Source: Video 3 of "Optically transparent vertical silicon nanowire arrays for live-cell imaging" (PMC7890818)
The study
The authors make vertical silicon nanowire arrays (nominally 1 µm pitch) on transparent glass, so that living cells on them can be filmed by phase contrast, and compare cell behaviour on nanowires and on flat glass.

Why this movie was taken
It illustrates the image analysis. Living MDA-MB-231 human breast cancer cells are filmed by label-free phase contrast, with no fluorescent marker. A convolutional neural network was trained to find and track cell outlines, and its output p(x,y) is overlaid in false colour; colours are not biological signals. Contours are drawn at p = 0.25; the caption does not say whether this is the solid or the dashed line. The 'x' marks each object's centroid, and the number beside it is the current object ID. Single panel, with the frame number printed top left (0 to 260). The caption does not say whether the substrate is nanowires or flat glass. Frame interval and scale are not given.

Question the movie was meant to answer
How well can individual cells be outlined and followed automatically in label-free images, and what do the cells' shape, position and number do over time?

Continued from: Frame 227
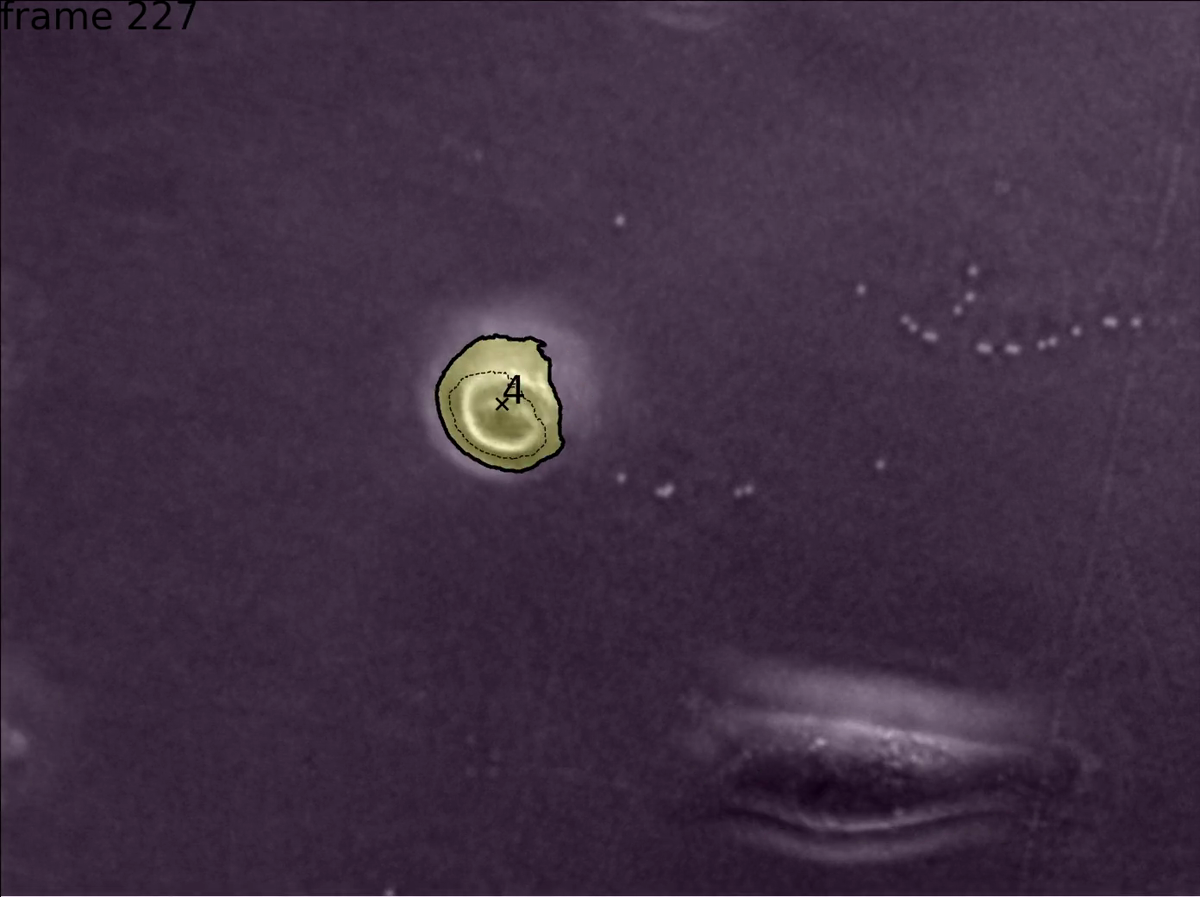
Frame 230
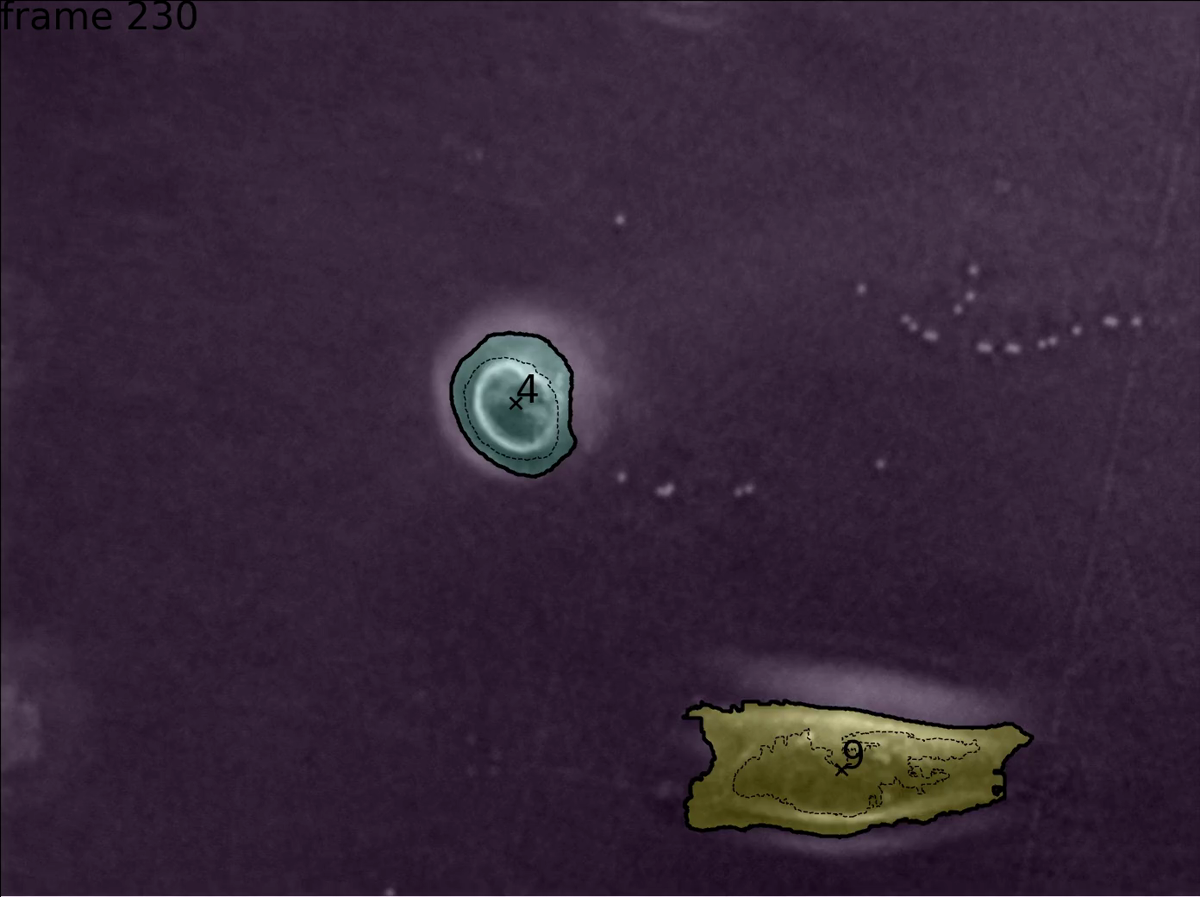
The upper cell takes a small step to the right, front first and rear second. Its right margin moves out by 228, when a thin spike appears briefly at the lower right, and only by 229 does its left margin draw in. The top edge stays put while the thick body eases right and slightly up, filling much of the thin upper lobe noted at 227. The net move is about a tenth of its width, with no violent recoil, so the rear was probably weakly attached and followed modest contraction. The spike may be a failed protrusion or uncertain detection.

The lower cell holds still as a taut, elongated band. It stays undetected through 229, then is outlined again in the same place as ID 9, confirming the detection failure. Its left end now shows two corners with a concave edge between, fitting tension across separate adhesions; faint membrane there at 228 suggests better detection, not new spreading. The right taper may be only partly captured.

The patch at the left field edge broadens slightly, but remains unidentified.

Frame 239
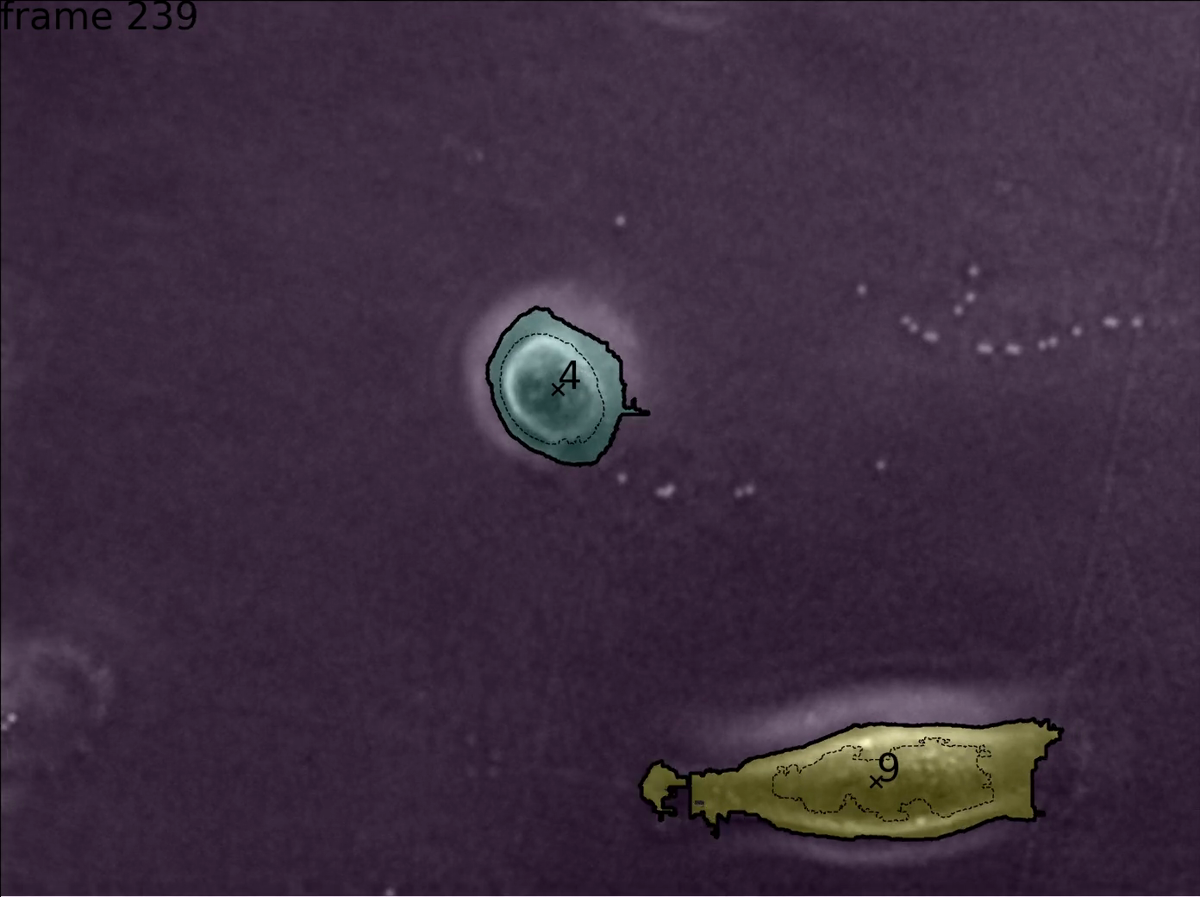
The upper cell keeps migrating rightward and slightly up, by about a third of its width, now by sustained protrusion and following rather than violent recoil. A blunt lobe extends right by 233 and shrinks by 234, but the left rear advances gradually until about 236 and then pauses while thin membrane remains ahead of the body. This fits modest actomyosin traction with rear adhesions releasing gradually. The spike at 239 could be a retraction fibre or uncertain detection.

The lower cell loses its broad, two-cornered left end between 230 and 232, leaving a narrow tail as its thick body shifts slightly right. Probably the upper-left adhesion failed and contraction pulled the body toward the right, where thin membrane extends a little by about 234. The separate left fragment at 239 is probably part of that tail, whose dark trace was visible earlier outside the outline, not shed cytoplasm.

The patch at the left edge advances steadily behind a curved, ruffled margin, so it is probably a third, spread cell entering. The network misses it, so it undercounts the cells.

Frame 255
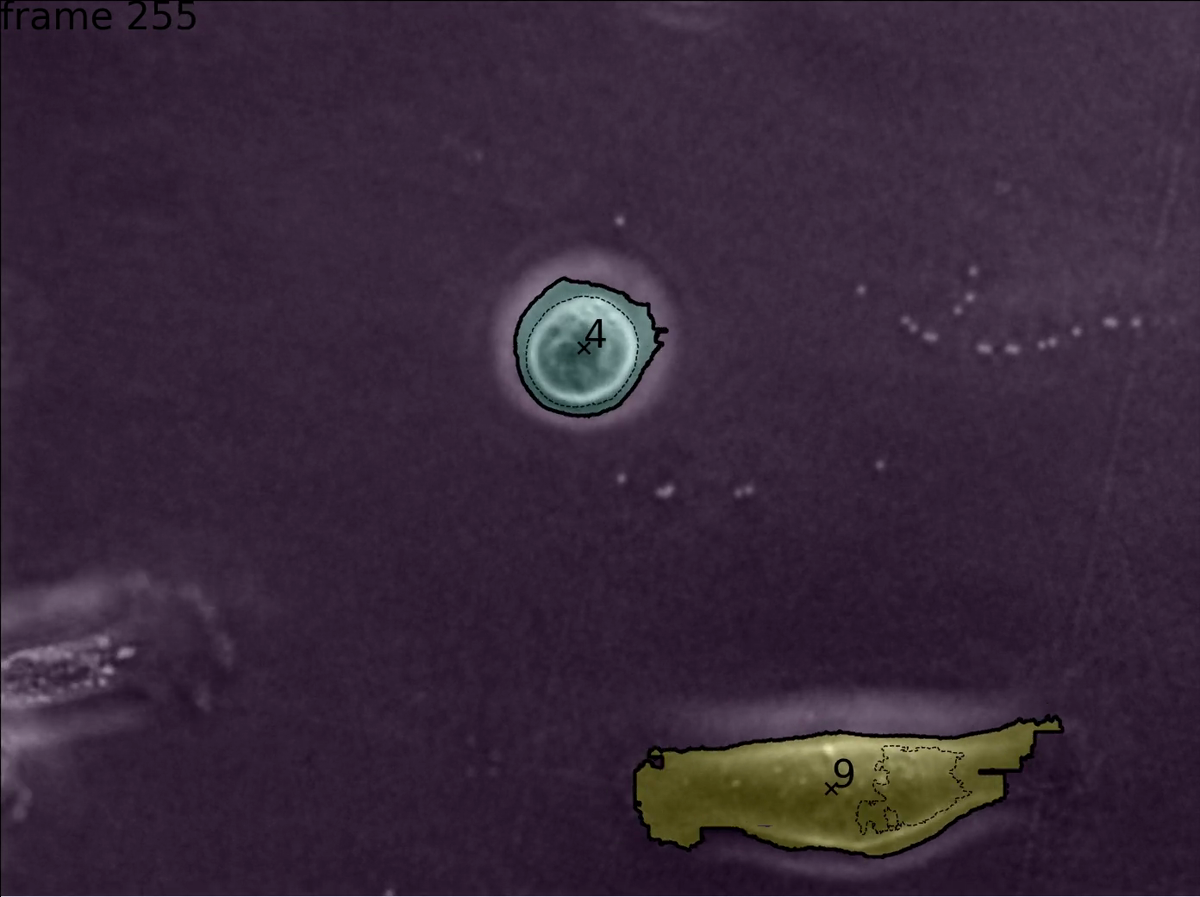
The upper cell ends its steady crawl with another stretch-and-release step. Until about 247 it eases right and slightly up, with a thin upper process outlined in some frames only. By 250 it is drawn out between that process and a lower-right corner, which stays nearly fixed to 252. In the single interval to 253 that corner goes and the body moves up by about a quarter of its width and rounds; it then stays put to 255. Myosin recoil after the lower-right adhesions failed is the likely cause; the movie is too near its end to exclude mitotic rounding.

The lower cell reverses again. Its narrow left tail broadens from about 247 into a blunt lobe, while the thick bulge shifts left and the lower-right margin recedes toward a fixed upper-right taper. The tail has probably become the leading side. The splits into 10 and 11 at 247 and into 12 and 13 at 253 are segmentation errors, each undone in the next frame.

The third cell is now unmistakable, its granular body following a broad ruffled lamella. It advances persistently over these frames, unlike its neighbours, yet remains undetected. Bright, rounded material also shows at the field edge beside it, perhaps another cell.

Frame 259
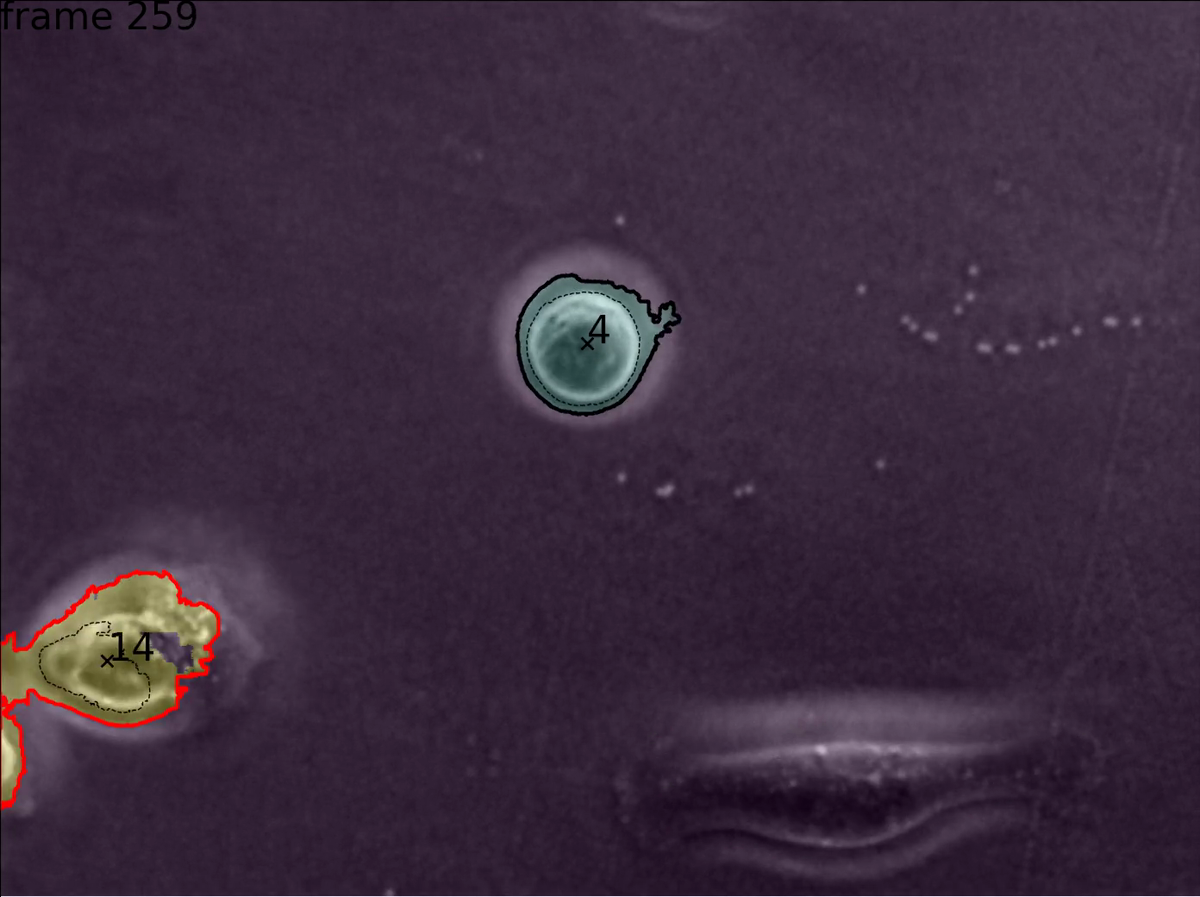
The third cell makes the clearest stretch-and-release step of the movie. Between 255 and 256 its granular body jumps right by about a third of its length, and its rear enters the field, while the front of its ruffled lamella stays almost fixed. The body gathers into a bright-rimmed oval, then barely moves. Myosin contraction toward an anchored front after the rear adhesions failed is likely, so my "advances persistently" hid a burst. This thicker, sharper-edged state probably explains why the network detects it at 257, as ID 14. The outline misses the lamella and intermittently joins the body to bright material at the field edge, which may be another cell or its own rear.

The lower cell is lost from 258, although its body remains in place. The reported count of two now stands for at least three cells.

The upper cell stays round and undivided, its right spike flickering, perhaps a retraction fibre. Recoil and mitotic rounding remain unresolved.

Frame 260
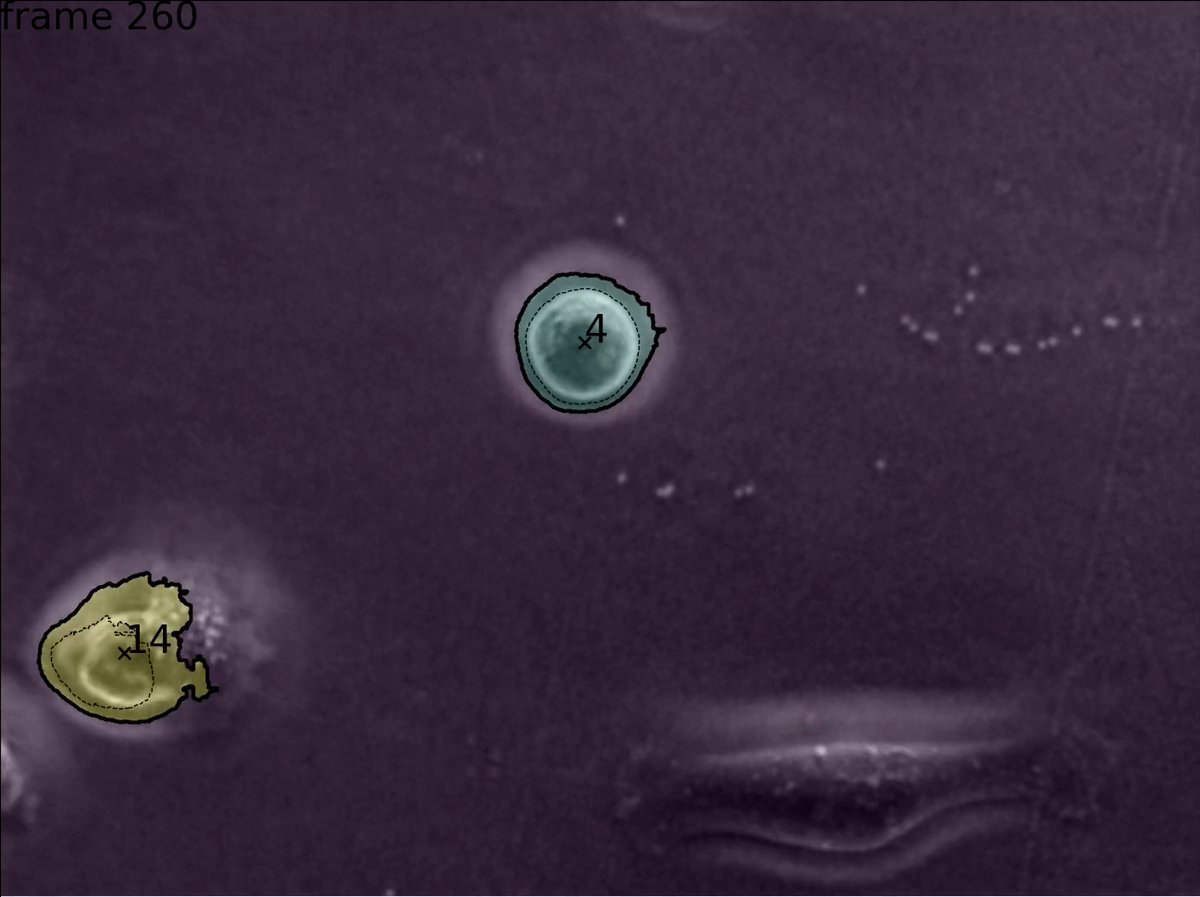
The third cell pauses after its recoil. Its thick body and the ruffled lamella ahead barely move, as expected once contraction has released the rear and tension has fallen. The outline drops the neck to the field edge, and the cell's rear now shows a smooth, haloed margin. The bright edge material stays put beyond a gap, so it is more likely another cell, and the neck was probably false detection, though a thin tether is not excluded. Granules at the base of the lamella, probably vesicles or small ruffles, stay in place but fall outside the outline, so the smaller area is not retraction.

The upper cell stays round and undivided, its right spike reduced to a nub within earlier flicker. Recoil followed by weak adhesion remains likely, but mitotic rounding cannot be excluded.

The lower cell still spans its band, undetected. The movie thus ends with two outlines for at least three cells: thick bodies are followed well, while thin, spread membrane, where migration is decided, is often missed.

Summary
MDA-MB-231 cells move by extending thin, probably actin-driven membrane, anchoring it, pulling the body toward it and releasing the rear. Anchoring and release, not protrusion alone, seem to decide whether they advance here. At first two compact cells protruded with little lasting advance, and the lower one rocked bodily until about frame 9, as if weakly attached. The upper cell spread by frame 56, then moved in stretch-and-release steps completed near 96, 173, 219 and 253, changing direction between them. It also crawled more gradually at 192–204 and 227–247, and ended only about two starting diameters from its origin. Its abrupt rounding after rear loss fits myosin-driven recoil, as interphase cells elsewhere round after partial loss of adhesion [PMC10165398], though neither myosin nor adhesions were labelled.

The lower cell's body shifted repeatedly, often toward lamella: rightward by 68, downward to 125, upward in bursts at 132–136 and 157–161, then downward again from 176, before any lower process was outlined. After 204 it stretched between opposing margins into a long, taut band, so active remodelling gave little net travel. A third cell entered from about 227 and made its own step at 255–256. No division was visible. The hexagonal lattice matches the paper's nanowire movie and is absent from its flat-glass movie, so the substrate is almost certainly the nanowire array.

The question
The movie answers it partly. Thick, rounded bodies are usually outlined and followed well: the upper cell keeps ID 4 from frame 3 to 260, even through its one-interval jump at 172–173. The exception is the ringed, out-of-focus lower cell, missed at 5 and 7. Thin membrane is captured inconsistently (68, 173), which biases area, shape and centroid. The spread lower cell is split at 210, 212, 247 and 253, each for one frame, lost at 227–229 although still present, and lost again from 258. The third cell goes undetected until 257. Frame 260 therefore has two outlines for at least three cells. Shape and body position are readable by eye. The lattice, if 1 µm in pitch, gives an approximate scale, but speed is not readable without the frame interval. Accuracy cannot be quantified without hand-drawn outlines, nor a nanowire effect from so few cells.

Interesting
Migration is intermittent: the upper cell stretches over many frames and recoils within one or two, and the third cell also jumps at 255–256 after a steady advance. Rear adhesion strength may set the step; in this cell line RhoA bursts at the rear accompany tail retraction [PMC7380942]. I am confident of the pattern, less of the cause. Imaging paxillin and myosin light chain during mild blebbistatin or ROCK inhibition, on nanowires and glass, would test it.

The upper cell is outlined protruding leftward at nearly one site, on and off, from 150 to 161, then steps that way at 173. This could reflect local memory from a lasting adhesion or Rac activity, but intermittent detection of one lasting process could mimic repetition, so confidence is low. A Rac biosensor with a membrane label could separate these.

The lower cell becomes a long band while the upper stays compact in the same field. Similar bands form in the paper's flat-glass movie, so the shape does not require nanowires. Balanced traction could stall it, or the cells could differ in adhesion or cell-cycle state. The shape difference is clear, its cause is not. Traction measurements, cutting one end by laser and a cell-cycle reporter would help; many cells are needed.

